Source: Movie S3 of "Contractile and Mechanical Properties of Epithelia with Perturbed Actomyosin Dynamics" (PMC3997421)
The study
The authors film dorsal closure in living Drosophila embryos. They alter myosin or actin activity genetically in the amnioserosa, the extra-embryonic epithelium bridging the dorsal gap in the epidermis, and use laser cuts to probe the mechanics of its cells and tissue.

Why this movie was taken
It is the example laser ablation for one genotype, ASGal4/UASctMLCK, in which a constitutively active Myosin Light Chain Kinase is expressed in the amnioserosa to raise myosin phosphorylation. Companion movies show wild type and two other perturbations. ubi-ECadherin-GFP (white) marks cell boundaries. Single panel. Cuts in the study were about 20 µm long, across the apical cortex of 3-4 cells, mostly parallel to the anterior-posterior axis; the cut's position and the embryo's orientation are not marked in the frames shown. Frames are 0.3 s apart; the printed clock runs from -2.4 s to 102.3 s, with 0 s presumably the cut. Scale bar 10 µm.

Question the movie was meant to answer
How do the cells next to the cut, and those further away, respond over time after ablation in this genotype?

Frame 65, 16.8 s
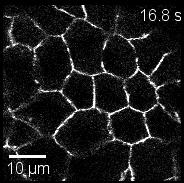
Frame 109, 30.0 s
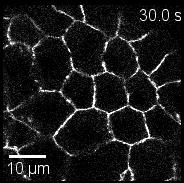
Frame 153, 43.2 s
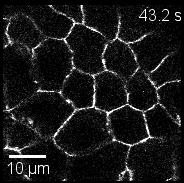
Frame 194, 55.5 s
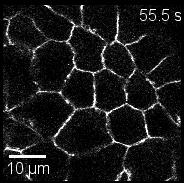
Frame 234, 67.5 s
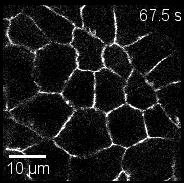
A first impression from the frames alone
Cut cells overshoot: after a pause of roughly 15 s they constrict together to little more than half their pre-cut apical area. Frames: recoil is over within seconds, the cells sit nearly still, then both shrink well past their starting size between about 30 and 86 s, while most uncut neighbours do not. Known: amnioserosa cells pulse, and wounded epithelia often show calcium- and Rho-driven actomyosin assembly. Inference: elastic return should stop near the starting shape, so overshoot suggests an active wound-induced contraction, perhaps exaggerated by constitutively active MLCK. Two pulses happening to coincide remain possible.

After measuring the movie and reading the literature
Laser-cut embryo cells later contract to half size
About half a minute after a laser slices across two neighbouring cells in one fly embryo, both cells shrink together to little more than half their original surface area while none of nine measured neighbours does so; cut cells in the one normal-embryo movie also shrink, but those in the two other altered genotypes do not.

What could not be tested comes first: the ablation movies mark only cadherin, and there is one per genotype, so whether the wound causes the contraction, and through which machinery, is inferred.

The amnioserosa is the thin sheet whose contraction helps close the back of the fly embryo. In this movie a laser slit crosses two of its cells in an embryo with constitutively active myosin light chain kinase. The first reader noticed that both later shrink below their starting size. That is correct.

Difference images place the cut across the upper-central cell A and the oval cell B. After a small recoil (A to 1.03, B to 1.13), A stays near its starting size and B relaxes to it. From about 29-33 s both fall at about 1% of starting area per second, to 0.55 and 0.52. None of nine other cells does so (0.84 to 1.23). The summed area of A and B shows the same curve, so the open junction is not the cause. The pause is nearer 25 s than 15 s for A.

Could it be chance? In uncut Movie S10 of this genotype, none of 59 cells lost 40% within 60 s, and no adjacent pair of 134 fell below 0.669 of its summed area in that time. But over 105 s one pair did fall to 0.563, and I confirmed it by eye. Such a size therefore occurs spontaneously, rarely; the speed and the match to exactly the cut cells argue for a response to the wound.

In the wild-type ablation movie the three cut cells together rise to 1.07 and fall to 0.59, lower than any of 33 uncut wild-type triplets (0.738). So the active kinase is not required and does not visibly exaggerate it. Yet two of three uncut cells there also shrank, to 0.68 and 0.74. In the other two movies the cut cells do not contract as a group: 0.95 with active myosin phosphatase, 1.13 with active formin. Unequal cuts and disputed frame intervals make this suggestive only.

Wound-triggered active contraction is best supported, at about 70%; coincident pulses and passive collapse remain.

The paper limits its analysis to 10 s, saying wound-healing remodelling follows; all its ablation figures plot recoil only. Calcium uncaging is already known to contract amnioserosa cells within a minute (PMC6893293). This is a quantified new case of a known kind of response; its possible loss in two genotypes is the only potentially new element.

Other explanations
1. Two spontaneous pulses coinciding (about 15%). For: 1 of 134 uncut ctMLCK pairs did contract to 0.563 in 105 s; uncut cells in S1 change by 25-35%. Against: none as fast in 60 s (0 of 134 pairs); exactly the two crossed cells; the S1 cut group also contracts.

2. Passive collapse or deflation of damaged cells, or neighbours pushing in (about 10%). For: cells C and I expand (1.16, 1.23), A's left border becomes wavy. Against: recoil first widens the cells; loss begins after about 30 s; cut DiaCA cells stay open without collapsing. Expanding neighbours would also follow from being pulled. Not excluded without a myosin marker.

3. Focus, out-of-plane movement or segmentation error (about 3%). Against: outlines stay sharp and overlays follow them; summed A+B gives the same curve.

4. Start of dying-cell extrusion (about 2%). A re-expands slightly by 102 s; too short a movie to exclude.

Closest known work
Nearest, opened at passages: PMC6893293. Laser Ca2+ uncaging in Drosophila, including amnioserosa with E-Cadherin-GFP, contracts targeted but not control cells within a minute, peak rate about 30 s, to about half area overall; reversible within 10 min in 1 of 3 amnioserosa cells. Same tissue, time course and size; differs in trigger (uncaging, not a cut) and in having no ctMLCK, MbsN300 or DiaCA comparison. Left as new: the measured delayed contraction of cut cells, and its possible absence in MbsN300 and DiaCA (1 movie each).
PMC3997421 (source, opened): mentions wound-healing remodelling without measuring it.
PMC12516192 (abstract only): wound lysate makes neighbouring Xenopus epithelium contract transiently.
PMC3629559 (abstract only): laser wounds in embryo epidermis trigger an instant calcium flash; a plausible trigger.
PMC3174941 (abstract only): DRhoGEF2 and amnioserosa pulsation and tension; not wound contraction.
A remembered report of actomyosin flow and apical constriction just after wounding in the pupal notum was searched for and not returned; it stays a lead.

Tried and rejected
First watershed in S2 and S4 leaked through cut junctions and was replaced with longer seeds; for S1 the summed area of the three cut cells was used. First S6/S10 segmentation was over-split and replaced; its filter drops cells with abrupt jumps (log area change above 0.6 per frame), which could hide very sudden events. S10 is sampled every 15 s and its stage relative to S3 is unknown. My earlier statement that no uncut pair contracts comparably within 105 s used a both-cells threshold; the summed-area test found one pair that does, and probabilities were lowered. The idea that contraction waits for junction resealing was dropped: B/right had regained 0.68 of its signal at 30 s, but A/B only 0.27, reaching 0.81 at 43 s. Focus change and exaggeration by ctMLCK are not supported.

